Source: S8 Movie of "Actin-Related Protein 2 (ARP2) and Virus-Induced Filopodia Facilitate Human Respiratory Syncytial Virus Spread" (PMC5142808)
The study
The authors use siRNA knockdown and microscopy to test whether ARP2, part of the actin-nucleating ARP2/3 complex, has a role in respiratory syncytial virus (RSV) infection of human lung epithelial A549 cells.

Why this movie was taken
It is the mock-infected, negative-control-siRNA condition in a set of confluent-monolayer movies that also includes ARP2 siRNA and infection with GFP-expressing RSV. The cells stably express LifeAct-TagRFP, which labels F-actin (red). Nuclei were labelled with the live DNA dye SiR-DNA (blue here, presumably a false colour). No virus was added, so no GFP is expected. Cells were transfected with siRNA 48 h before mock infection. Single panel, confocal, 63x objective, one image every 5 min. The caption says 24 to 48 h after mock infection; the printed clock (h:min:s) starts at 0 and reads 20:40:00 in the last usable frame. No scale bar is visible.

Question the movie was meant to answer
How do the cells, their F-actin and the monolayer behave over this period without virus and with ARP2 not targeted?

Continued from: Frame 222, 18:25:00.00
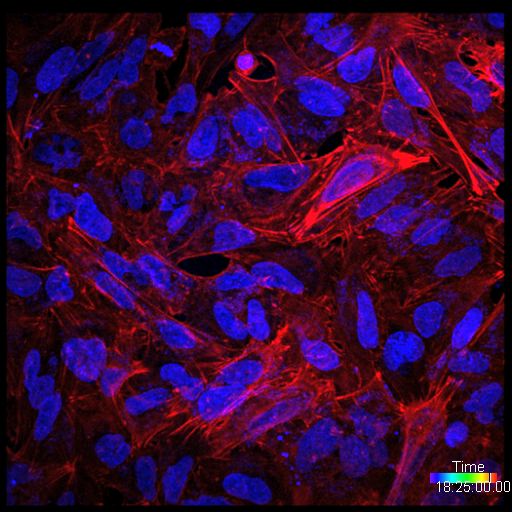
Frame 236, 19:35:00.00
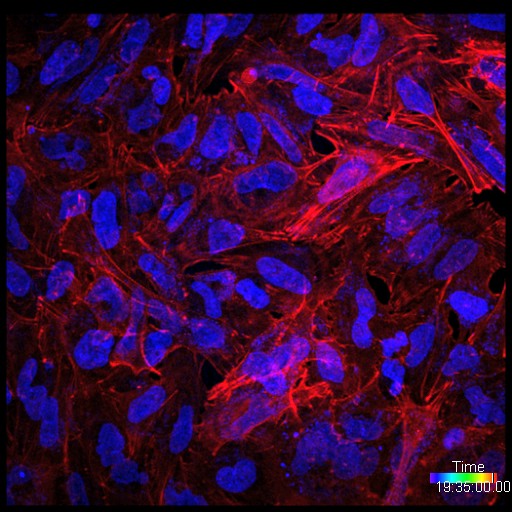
Two mitoses finish while a contractile cell loses more of its grip. Near the top, the chromosomes hold their plate only to about 18:35 and separate by 18:40, when the adjoining gap is near its widest. Compact daughter nuclei follow by 18:50–19:00, and the gap falls to a remnant by 19:05. Below the right-hand gaps, a grainy nucleus still intact at 18:35 gives way to a plate amid large openings by 18:50. Its chromosomes separate by 19:05, and the two masses are now lobed nuclei in a largely refilled space.

The paired-nuclei cell contracts: its nuclei crowd into one broad mass by 18:50, its left edge becomes spiky, and a hole opens there by about 19:10. The mass never condenses and is now lobed, so detachment and myosin-driven recoil are likelier than mitosis.

Beside the left actin focus, the long parallel fibres break up by 18:50 and nuclei spread apart, yet the lens-shaped hole narrows to a slit. Near the top, the dense DNA body fades to a remnant and the adjoining hole fills as a neighbour's nucleus moves in, supporting death followed by replacement.

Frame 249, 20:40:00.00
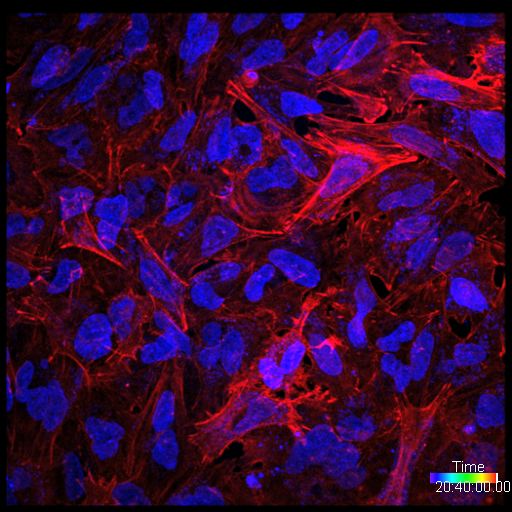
The sheet ends the movie still dividing and exchanging grip. The contracting paired-nuclei cell throws an actin-rich edge leftward at 19:45–19:55 as the hole there closes, then pulls in by 20:10. Its lobed nuclear mass resolves into two compact, brighter nuclei ringed by spiky actin and small holes. No plate formed, so adhesion loss, perhaps with early death, remains likelier than mitosis.

Just below, a notched nucleus still intact at 20:05 becomes ragged, condensed chromosomes by 20:10 and a narrower mass at 20:20 as holes open. The DNA almost vanishes at 20:25–20:30 and a compact mass is back by 20:40, so the rounding cell probably moved out of the confocal plane and partly returned; segregation is unproven.

At upper right, a long bundle survives to 20:10 but is gone by 20:20; its cell's nucleus swings sideways and new holes open nearby, as expected if an anchor failed. The recent daughters below the right-hand gaps refill their nuclei.

Without virus and with ARP2 not targeted, then, this monolayer remains motile, contractile and repeatedly self-sealing, with divisions and probable deaths in its baseline.

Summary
These A549 cells form a sheet held under tension by contractile stress fibres, and the sheet opens and reseals continually; cell-free gaps stay at about 2% of the field or less. Thirteen divisions reached chromosome separation, eight of them before 5 h and five in the following 15 h, with another mitosis under way at the end. Dividing cells lost actin bundles and drew back from neighbours. Their chromosomes then separated, and the gaps usually shrank as daughters respread or neighbours moved in. One binucleate cell (2:00–3:40) segregated its DNA abnormally.

Openings also appeared without mitosis, as cells moved or lost anchors. The largest tore open at 8:05, was widest at about 9:20 and had mostly closed by 11:25–11:30. Bundles at the left actin focus and in the paired-nuclei cell repeatedly broke and re-formed between 10 and 20 h, probably as myosin pulled against failing adhesions. One stress-fibre cell kept thick bundles from start to finish while its neighbours changed. At least five cells shrank their DNA to dense bodies without forming a plate and probably died. At 20:40 the sheet was still nearly closed, with scattered gaps.

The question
The movie answers partly. Without virus and with ARP2 not targeted, cells keep moving, dividing and rebuilding stress fibres, and the monolayer remains largely intact with transient holes. The tear and its repair (8:05–11:30), the recoil at right (6:40–7:30) and the late divisions (18:25–19:05) show this best.

It cannot show what ARP2 or RSV contributes; that needs the matched movies. ARP2 levels are not shown, branched actin is not distinguished from bundled actin, and one field gives no measure of variation. Transfection, LifeAct or illumination could contribute to the deaths and abnormal nuclei, and so could the DNA dye: in other human lines SiR-DNA induces DNA damage and G2 arrest (PMC5962532) and, with imaging light, anaphase bridges (PMC10509460). The dye, or confluence, could also explain why divisions became sparse.

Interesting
First, nuclear lobing is often reversible: nuclei became lobed, crescent-shaped or smooth without dividing (6:00–7:15, 9:35–11:45). Crowding, actin load or vacuoles could deform them. I am confident of the shape changes, less so of the cause. Lamin A/C staining, three-dimensional imaging and acute myosin inhibition would test it.

Second, gaps opened beside one cell at about 3:05, some 35 min before its chromatin visibly clumped at 3:40. In HeLa cells adhesions are lost in G2, before mitosis (PMC6122981). Confidence is only moderate: few cells, and a DNA signal near saturation, which could hide early condensation. A paxillin reporter with a CDK1-activity sensor would time the two events.

Third, detachment and nuclear shrinkage came in either order. One cell tore loose at 8:05 and its nucleus then shrank, losing over half its area between 8:35 and 9:20; beside the left actin focus, a nucleus had shrunk by 11:05, before the hole there opened at 11:30. Detachment may trigger death, or early death may weaken adhesion; the torn cell's neighbour may also have engulfed it. Confidence in the orders is fair, but low for cause and engulfment. A caspase reporter with adhesion and membrane labels, with and without caspase inhibition, could separate these.

